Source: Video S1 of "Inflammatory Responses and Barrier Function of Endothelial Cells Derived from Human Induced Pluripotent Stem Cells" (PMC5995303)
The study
The authors derive endothelial cells from human induced pluripotent stem cells (hiPSC-ECs), isolated as CD34+ cells on day 6 or CD31+ cells on day 10 of differentiation, and compare them with primary human endothelial cells in assays of barrier function, inflammatory response, leukocyte adhesion and vessel formation.

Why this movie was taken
It belongs to the leukocyte adhesion assay under flow. hiPSC-ECs were seeded in a microfluidic channel and treated with TNFα, a pro-inflammatory agent (12 h, 10 ng/mL in the related figure). Human leukocytes were then pumped over them at venous shear stress (0.5 dyn/cm2) for 5 min, followed by 5 min of culture medium to wash away non-specifically attached cells. The movie is a single greyscale view with no colour marker, label, clock or scale bar. Not stated in the material available: whether the cells are CD31+ or CD34+, which part of the perfusion or wash is shown, the flow direction, frame interval and scale.

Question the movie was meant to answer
How do leukocytes carried in flow behave over TNFα-treated hiPSC-ECs, and do any attach?

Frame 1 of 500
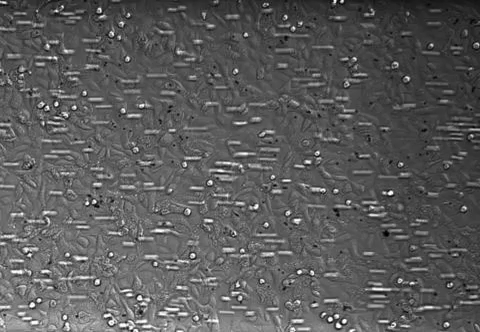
The endothelial cells form the vessel wall of this model: a layer of flattened, irregularly oriented hiPSC-ECs, faintly outlined by their refractile edges, with human leukocytes pumped over them. In endothelium generally, TNFα acts through NF-κB to switch on E-selectin, VCAM-1 and ICAM-1 over hours. Selectin bonds form and break fast enough to slow a passing leukocyte into rolling; activated integrins then bind ICAM-1 and VCAM-1 and hold it against the drag. The assay asks whether stem-cell-derived endothelium can carry out this capture at venous shear.

Two leukocyte populations are already apparent. Many cells are travelling freely, each smeared by its motion during the exposure into a streak along a shared flow axis. Streak lengths differ, probably because cells nearer the wall move more slowly. Dozens of others are sharp, round and bright, so they moved little during the exposure: they are arrested or rolling slowly, singly or in small clusters. The abundant streaks suggest leukocytes are still being delivered, and earlier arrivals have probably already attached. A single frame cannot separate firm adhesion from slow rolling, nor exclude a few rounded endothelial cells; whether these cells hold their place in later frames will help decide.

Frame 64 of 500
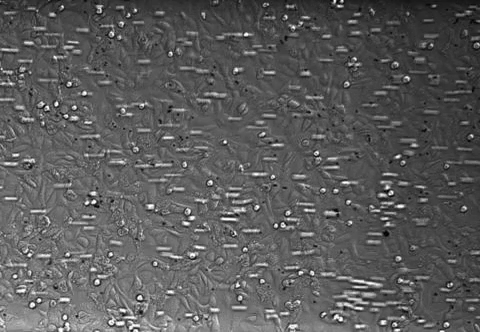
The TNFα-treated endothelium is holding leukocytes against the flow. Most of the round, bright cells seen at the start are still in place, including several pairs, while freely carried cells keep streaking past. This supports firm adhesion for most of them, probably through integrins bound to ICAM-1 or VCAM-1.

A few cells behave differently. Near mid-channel in the lower half, one leukocyte advances just over a diameter in small steps, and another nearby shifts only about half a diameter. Such creep fits bonds failing at the rear while others form ahead, though no molecule is labelled here. These slow movers suggest that flow runs from left to right. A few further leukocytes have settled on previously empty endothelium, while the tight cluster near the lower channel edge has lost members, so some contacts are reversible.

The carried cells also surge three times, covering roughly half as much ground again per frame. Uneven pumping is likely, and most held cells withstand the added drag. Streaks remain abundant, so delivery probably continues and washing has not begun to clear the channel.

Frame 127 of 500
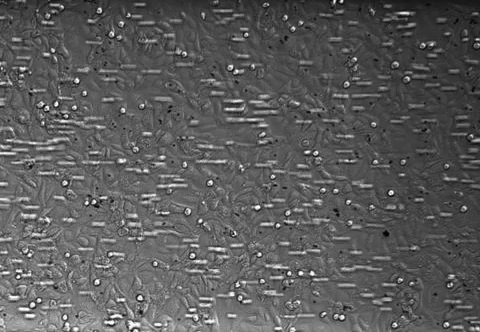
The endothelium goes on capturing leukocytes while letting a minority slip, so the attached population is turning over at its margins around a stable core. Most arrested cells have not moved, which strengthens the case for firm adhesion.

Three contacts in the lower half of the channel show the range. One leukocyte settles immediately upstream of an arrested pair and holds, making a row of three along the flow. Arrested cells may have helped catch it, since leukocytes elsewhere tether to one another through L-selectin and PSGL-1, but a locally adhesive endothelial patch would look the same. A member of another pair inches away from its partner and is then gone, probably because its bonds failed under drag. A third leukocyte stays put at first, creeps about two diameters downstream, then pauses again, so arrest is not always final.

Unattached cells still stream past in abundance, and the endothelial layer shows no obvious retraction.

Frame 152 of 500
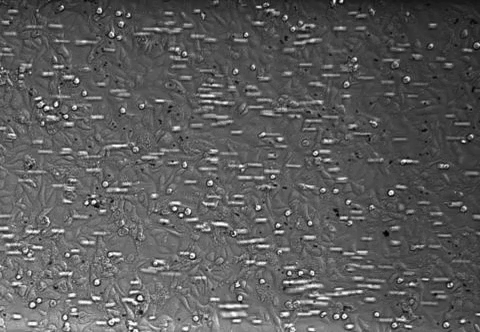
The endothelium adds four newly held leukocytes around its firmly arrested core, while giving other cells only brief contact. One settles among the held cells near the upper channel edge, one in the lower channel toward the outflow, and one just below mid-height right of mid-channel, the last two after creeping about one to one and a half diameters. Upstream, a leukocyte that had only recently begun creeping is lost from its place, and a similar cell appears about five diameters downstream on the same flow line, creeps a diameter and holds. This may be one cell releasing and re-engaging.

Late in the interval, two leukocytes roll up behind a long-arrested cell left of mid-channel, making a group of three, though both are still moving. This second upstream gathering fits secondary capture or local disturbance of flow by the arrested cell, although an adhesive patch or chance remains possible.

Neighbours do not guarantee retention: visitors beside held cells in the upper channel are gone within a few frames while those cells stay. The lower-channel creeper that had paused moves on by about three diameters. The row of three remains intact, and streaks are still abundant, so washout is not apparent.

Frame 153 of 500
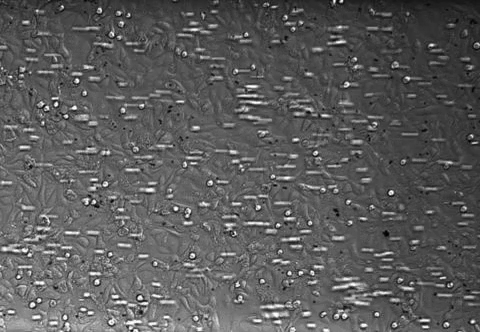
The endothelium passes most leukocytes straight by while the arrested ones hold, and this single-frame step contrasts the two states directly. Several loose groups of carried leukocytes, one above mid-channel and two in the lower channel, reappear roughly five cell diameters to the right with their arrangement largely kept. This confirms the left-to-right flow inferred earlier. Their shared speed suggests similar heights above the wall and no lasting tether; whether group members also adhere to one another is unclear.

Over the same step, most round cells stay put, including the row of three, so their bonds withstand the drag. In the recent group left of mid-channel, the smaller newcomer slides about a diameter onto the flank of the long-arrested cell, while the larger one creeps only a fraction of a diameter. Neither has yet come to rest. Delivery shows no sign of ending, and the endothelial layer is unchanged.

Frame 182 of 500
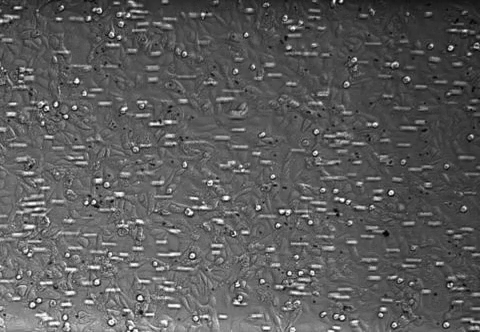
The endothelium is slowing some leukocytes gradually, so braking itself is visible here. In the lower mid-channel, the leukocyte already creeping there moves about two and a half diameters, mostly early on, and almost stops just above the row of three. A second appears nearer mid-channel, moves steadily but far more slowly than the streaming cells, and also decelerates until it rests against the upstream side of an arrested cell. Such braking would fit selectin-supported rolling giving way to a growing number of integrin bonds, although this movie cannot identify the molecules. The second cell's neighbour may simply have blocked it, so contact after rolling is another route to the upstream groupings, besides capture directly from flow.

Nearness does not ensure a lasting group. Both newcomers left of mid-channel slip past the long-arrested cell within about eight frames, one along its flank and the other over or beside it, and leave it standing alone. A different leukocyte then rolls up from upstream, slows and presses against it, forming one compact bright body. Most arrested cells, including the row of three, hold. Delivery continues, with no sign of washout.

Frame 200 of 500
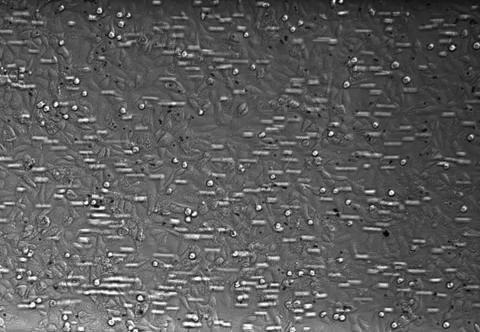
The endothelium builds a new group of three left of mid-channel, showing how clusters change by sliding and rolling. The leukocyte pressed against the long-arrested cell works its way round, emerges on the downstream side and then holds. Since nothing blocks it there, its own endothelial bonds probably stop it. A third leukocyte then appears just upstream and slightly to one side and draws level with the others. It is still rolling as the interval ends, at roughly half a diameter or more per frame.

Farther upstream, another leukocyte settles beside an arrested cell, creeps slightly and holds. Elsewhere, the leukocyte that had come to rest against an arrested cell below mid-channel is lost while that cell stays, and the one that had braked above the row of three slips away too, so near-arrest was not durable. The row itself holds.

Free cells travel nearly half as far again per frame midway through, probably reflecting a brief rise in flow speed. Most arrested leukocytes stay put throughout, so their bonds have strength in reserve.

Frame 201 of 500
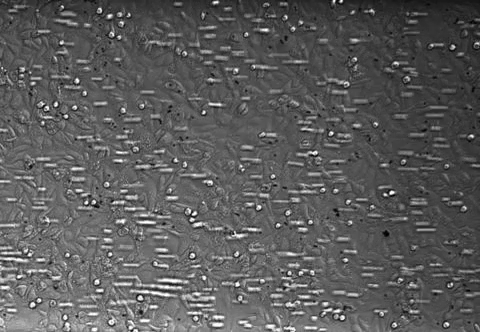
The endothelium holds most leukocytes firmly, but the newest member of the group left of mid-channel is still sliding. That leukocyte shifts downstream by roughly half a cell diameter while its two neighbours stay fixed, so lying beside held cells does not stop it. A free cell now passes just beside it and may have nudged it, or a rear bond may have failed under drag. Elsewhere, one leukocyte in the upper channel and one right of mid-channel creep less than a diameter or so, probably on short-lived bonds. The row of three holds.

In the lower channel, three unusually long streaks advance together by roughly the same distance as many shorter ones. They are probably strings of leukocytes travelling in file or loosely joined, rather than faster cells, so streak length alone is an unreliable measure of speed. Delivery continues.

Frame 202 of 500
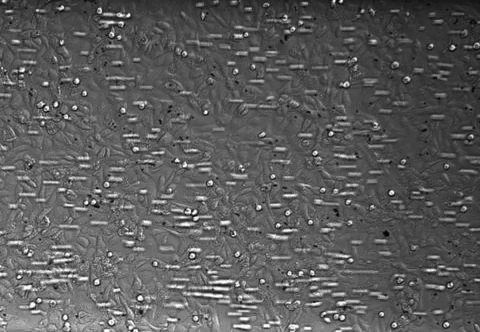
The endothelium still holds its arrested core, while the newest member of the group left of mid-channel continues to slide. That leukocyte moves downstream by about another half cell diameter and now lies beside its downstream neighbour, while the other two stay fixed. Successive small advances fit bonds failing at the rear as new ones form ahead. Free cells pass close beside it again, so repeated nudging remains possible.

Collision or close passage need not dislodge a captured cell. Just downstream of this group, an arrested leukocyte partly overlapped by a streaking cell in the previous frame remains in place, and the passing cell travels on with the stream. The row of three also holds. In the upper channel, the creeping leukocyte advances slightly again, consistent with weak, short-lived attachment.

The three long streaks keep their lengths and arrangement while moving roughly five diameters, strengthening the idea that they are strings of leukocytes carried together. Delivery continues.

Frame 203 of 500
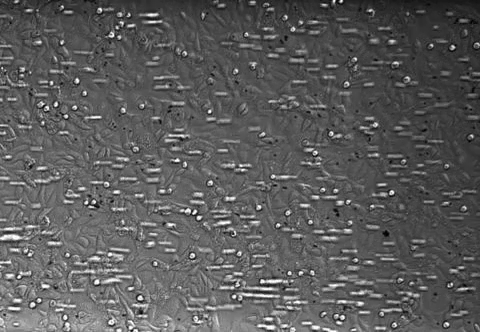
The endothelium lets the mobile member of the group left of mid-channel keep rolling or sliding while its two neighbours hold. This leukocyte advances another half cell diameter or so, a third similar step, and now lies beyond its downstream neighbour. Such even progress fits continual bond turnover better than occasional nudges, and contact with that neighbour did not stop it. The creeping cell in the upper channel also advances by less than a diameter.

In the lower channel, a round leukocyte appears immediately upstream of another slow or attached cell, directly below the passing strings. It may have left the lowest string and been caught, but one frame cannot establish its origin or whether it will hold.

The uppermost string now overlaps an arrested leukocyte that remains in place. That cell either withstands contact or is being passed overhead. The row of three holds, and delivery continues.

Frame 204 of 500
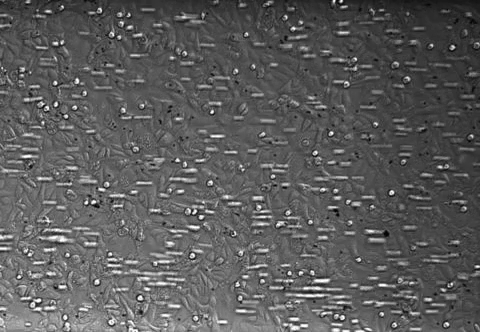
The endothelium loses one brief contact but keeps its arrested core, including cells that free leukocytes have just passed over. In the lower channel, the leukocyte that had appeared upstream of another cell is gone after a single frame while that neighbour stays, so it was at most a momentary tether and not a lasting capture. By contrast, the arrested leukocyte overlapped by the uppermost string is uncovered in the same place. Its bonds withstood the passage, or the string travelled above it without contact.

The mobile member left of mid-channel continues beyond its two fixed neighbours by slightly less than half a diameter. The upper-channel creeper and one right of mid-channel also advance a fraction of a diameter, which fits gradual bond turnover on separate patches of endothelium. Near the upstream upper edge, a round leukocyte now sits just behind an arrested one; whether it holds is unknown. The row of three holds, and delivery continues.

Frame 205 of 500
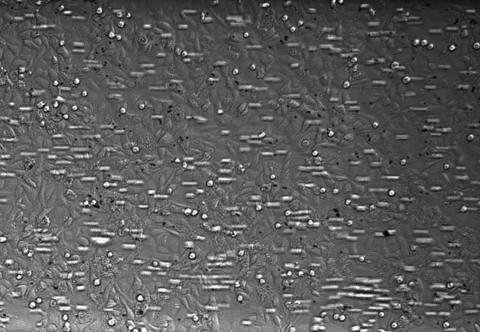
The endothelium gains several possible contacts and loses another, so capture still depends on whether a touch matures into lasting adhesion. In the upper downstream channel, two round leukocytes now sit just upstream of an arrested cell, and in the lower mid-channel another lies beside and slightly upstream of a held one. A short, slow streak just behind that last site a frame earlier may be the same leukocyte braking. All three could be tethers, perhaps aided by the neighbouring cell, but one frame cannot show that they will hold. The leukocyte that sat behind an arrested cell near the upstream upper edge is gone, while its neighbour stays, so that contact was brief.

The mobile member left of mid-channel advances nearly another half diameter past its two fixed neighbours, and the creeper right of mid-channel also edges forward. The upper-channel creeper speeds up, moving just over a diameter in this one frame, still far short of the stream's pace. It is probably losing rear bonds faster than it makes new ones. The row of three holds. More long strings stream through the lower channel, so delivery continues.

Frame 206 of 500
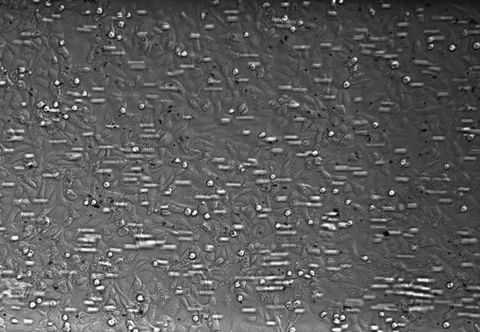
The endothelium fails to keep at least two of the three contacts that appeared in the last frame, so these touches end before firm adhesion forms. In the lower mid-channel, the leukocyte beside a held cell is gone after one frame, while its partner stays as one of the long strings passes close by. In the upper downstream channel, the two round cells upstream of an arrested leukocyte have also left their places, and that cell remains. These contacts were at most momentary tethers, or cells that slowed beside an obstacle without bonding.

Rolling continues where bonds seem to turn over. The upper-channel creeper is now rolling outright, covering about one and a half diameters in this frame, while the mobile member left of mid-channel and a leukocyte in the lower channel, right of mid-channel, each move less than half to half a diameter. A new round cell sits just upstream of an arrested one in the upper channel; its retention is untested. The row of three holds, and delivery continues.

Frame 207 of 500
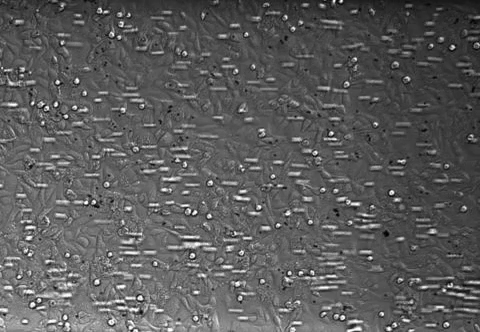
The endothelium keeps its firmly attached leukocytes as the strings sweep past, but it fails to keep another brief contact. The round cell that had appeared just upstream of an arrested leukocyte in the upper channel is gone after one frame while its neighbour stays, so it too was at most a momentary tether. In the lower downstream channel, an arrested cell beside the strings is uncovered in the same place as they move on, and cells farther upstream, right of mid-channel, also hold after a dense group of carried leukocytes goes by. Either their bonds withstand the disturbance, or the traffic passes just above them.

Slow movement remains uneven. The upper-channel roller covers well over a diameter again, about a third of the stream's pace, so some tether to the wall probably still restrains it. The lower-channel creeper right of mid-channel advances about three-quarters of a diameter, while the mobile member left of mid-channel moves less than half. Such variation fits bonds breaking and re-forming at random. The row of three holds, and delivery continues.

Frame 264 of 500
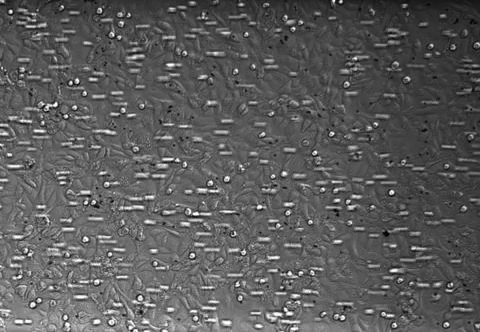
The endothelium brings two rolling leukocytes to arrest. The upper-channel roller covers about four more diameters, slows within several frames, stops on empty endothelium right of mid-channel and holds. Just below mid-height, left of mid-channel, a newcomer appears about two diameters upstream of a held cell, edges around its side, then slows and stops about two diameters beyond. The neighbour therefore did not act as a fixed stop; a probable cause in both is a growing number of integrin bonds with the wall. Farther upstream, another leukocyte settles on bare endothelium, creeps slightly and holds.

The group left of mid-channel changes in two ways. Its mobile member rolls onward and out. The downstream one of the two others elongates, moves just over a diameter with the flow, then returns upstream to its starting place over about 25 frames. Flow cannot push it back, so it is probably crawling, as T cells do against flow on ICAM-1 (PMC6527389); a shortening tether could also pull it.

The creeper right of mid-channel rolls on toward the outflow without arresting. In the upper upstream channel, a held cell slips two diameters to rest against its neighbour. The row of three and most arrested cells persist, and delivery continues.

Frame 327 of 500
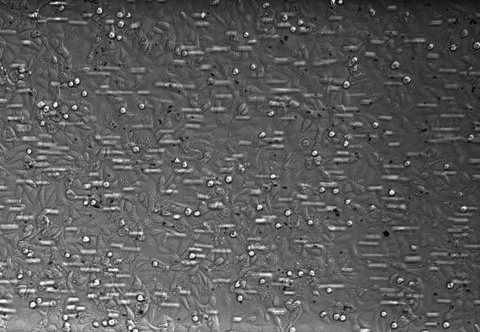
The endothelium keeps its arrested core while the flow surges twice. From about frame 290 the carried cells travel roughly 40% farther per frame, then slow, then surge again near frame 315 and stay somewhat faster. Uneven pumping is likely. The row of three and most of the core do not move, so their bonds tolerate any added drag.

Two weaker contacts fail around the second surge. A leukocyte near the upstream end, which had been creeping in along the wall for about 20 frames, is swept off, and another in the lower mid-channel, held for about 100 frames, slips about a diameter and keeps creeping. The timing suggests that drag broke their bonds but does not prove it.

Capture also continues. Near the upstream end, another leukocyte creeps about one and a half diameters, then holds on through both surges, and one arriving right of mid-channel also creeps and remains. The cell that had crawled back upstream left of mid-channel stays beside its neighbour. Streaks remain abundant, so washout is still not evident.

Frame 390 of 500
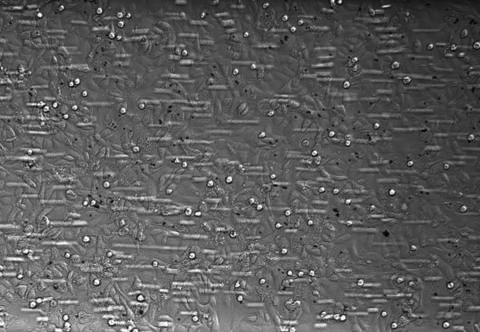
The endothelium is losing its grip on one leukocyte by degrees, the reverse of the braking seen earlier. In the lower mid-channel, the cell that began to slip around the last surge creeps downstream, slowly at first and then in longer steps, covering about five diameters in all while staying in contact with the wall. Over the same interval, the carried cells surge near frames 339, 366 and 389, with slower flow between, and the first surge is the strongest so far. The creeper speeds up from about the second surge, so rising drag may have helped break its bonds faster than new ones formed.

A less adhesive patch of endothelium could do the same. An earlier leukocyte crept along almost this same line and was lost just above the row of three, which favours a local weakness. The row of three and most of the core stay put.

Capture continues: one leukocyte settles just upstream of a held cell near mid-channel and stays, and another arrests in the lower downstream channel without an attached neighbour. Streaks remain abundant, so washout is not evident.

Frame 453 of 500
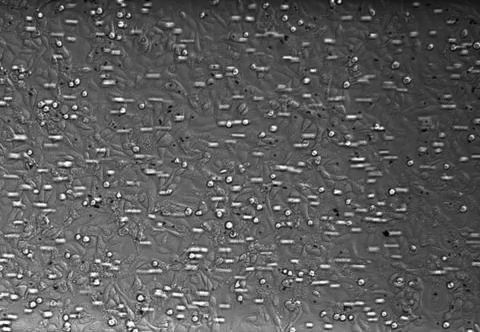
The endothelium captures at least six newcomers that hold, more than in the two preceding intervals together, as the flow generally slackens. The carried cells soon cover a third less ground per frame, surge briefly around frames 416–425, then slow again to little more than half their starting pace. Low drag probably gives each tether longer to form and less force to resist, and the surge again favours uneven pumping.

Near mid-channel in the lower half, an unusually large leukocyte, about a quarter wider than its neighbours, creeps about two diameters downstream at a fairly steady pace. It then stops within a few frames just above a darker-rimmed cell and stays fixed, even through the surge. Such arrest fits integrin engagement; its size may mean a monocyte, but nothing here identifies it. A smaller leukocyte arriving later nearby also creeps and slows. The row of three gains a fourth member at its upstream end, which persists, another case of gathering beside attached cells.

Lower drag does not rescue every contact: just above that row, the creeping leukocyte moves another two diameters or so and is lost by about frame 404. Most of the core holds, and carried cells remain plentiful, so washout is still not evident.

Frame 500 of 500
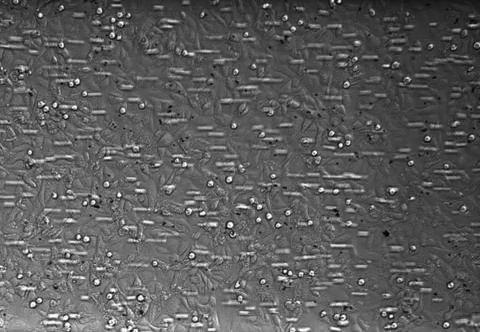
The endothelium ends the movie holding more leukocytes than it did at the start, against a pulsing flow. Carried cells speed up, slow, surge near frame 488 and slow again, which supports uneven pumping, yet the large leukocyte scarcely moves and all four members of the row stay. Bonds formed in the slow phase therefore withstand the later rise in drag.

Other contacts are still being sorted. Just above mid-channel height, a leukocyte creeps less than a diameter early, then holds, while a cell just downstream of it rolls on. A round cell beside the large leukocyte rolls about four diameters, rests against the smaller newcomer for about 20 frames, then works past it and holds just over a diameter beyond. A neighbour can thus be a resting place on the way to arrest elsewhere. Toward the outflow, a newcomer creeps about one and a half diameters over empty endothelium and is still there at the end, its retention untested.

Free cells remain abundant, so no washout was seen. TNFα-treated hiPSC-ECs thus support rolling, arrest and release under flow, but this movie cannot show survival through washing, dependence on TNFα or the molecules involved.

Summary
TNFα-treated hiPSC-ECs form an adhesive wall beneath flowing leukocytes and accumulate them. In other endothelia, selectins slow passing cells and integrins binding ICAM-1 or VCAM-1 arrest them; no molecule is labelled here. Only frame numbers are available as times. By one count, about 84 round cells are held at frame 1 and about 117 at frame 500, and roughly 75 of the first set stay within half a diameter of their starting places. Gains therefore outweigh losses. Carried cells move left to right, about five diameters per frame (152–153), in surges that recur throughout the movie, so pumping is uneven. Most contacts at the margin are slow and reversible. By frame 182 two leukocytes have braked, and both are lost by 200. An upper-channel cell creeps, rolls and then arrests (about 197–216). In a group left of mid-channel, one cell slides through and leaves, while another moves downstream and then back upstream (about 215–264), probably crawling. Around frame 315 a surge coincides with two weak contacts failing; one of those cells creeps away by about 404. A large leukocyte creeps, stops and stays (395–500). The endothelium shows no obvious retraction.

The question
Partly answered. Leukocytes do attach: most stream past, some slide or roll slowly, and a minority arrest, singly or in groups. Firm adhesion is best shown by cells unmoved from frame 1 to 500, by about 30 newcomers that last to the end, and by the row that grows from a pair to three (by 127) and four (by 453). Braking or rolling to arrest appears in 153–182, 207–264 and 390–453, fleeting contact in 203–207, and release in 182–200 and 316–404. Free cells remain abundant throughout, so resistance to a wash was not seen. With no untreated control, blocking antibody or primary endothelium, the movie cannot show dependence on TNFα, the molecules used, or equivalence to primary cells.

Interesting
1. Some newcomers gather just upstream of held leukocytes (64–127, 127–152, 390–453). This could be secondary capture through L-selectin and PSGL-1, obstruction, or an adhesive patch, but enrichment is not supported: 9 of 37 newcomers that held first appeared within about three diameters upstream of a held cell, where random placement gives about 6 (range 2–10). Test this with more fields, block L-selectin or PSGL-1, and map E-selectin and VCAM-1 afterwards.

2. Two leukocytes, 200 frames apart, pause at nearly the same place in the lower mid-channel, creep along the same line and are lost just above the row (1–188, 200–404). Nearby cells stay, so this stretch of endothelium may be less adhesive; two cells cannot prove it, and surges in flow may contribute. Track more cells, stain the same field, and repeat under steady controlled shear.

3. Long-held leukocytes mostly stay round and bright, with no clear transmigration, but one elongates and moves back against the flow by just over a diameter (about 240–264). T cells crawl upstream on ICAM-1 and on TNFα-stimulated primary endothelium when LFA-1 can bind ICAM-1 (PMC6527389). The return is certain; active crawling is likely, since tether shortening remains possible. Record for longer with labelled leukocytes and junctions, and block LFA-1.

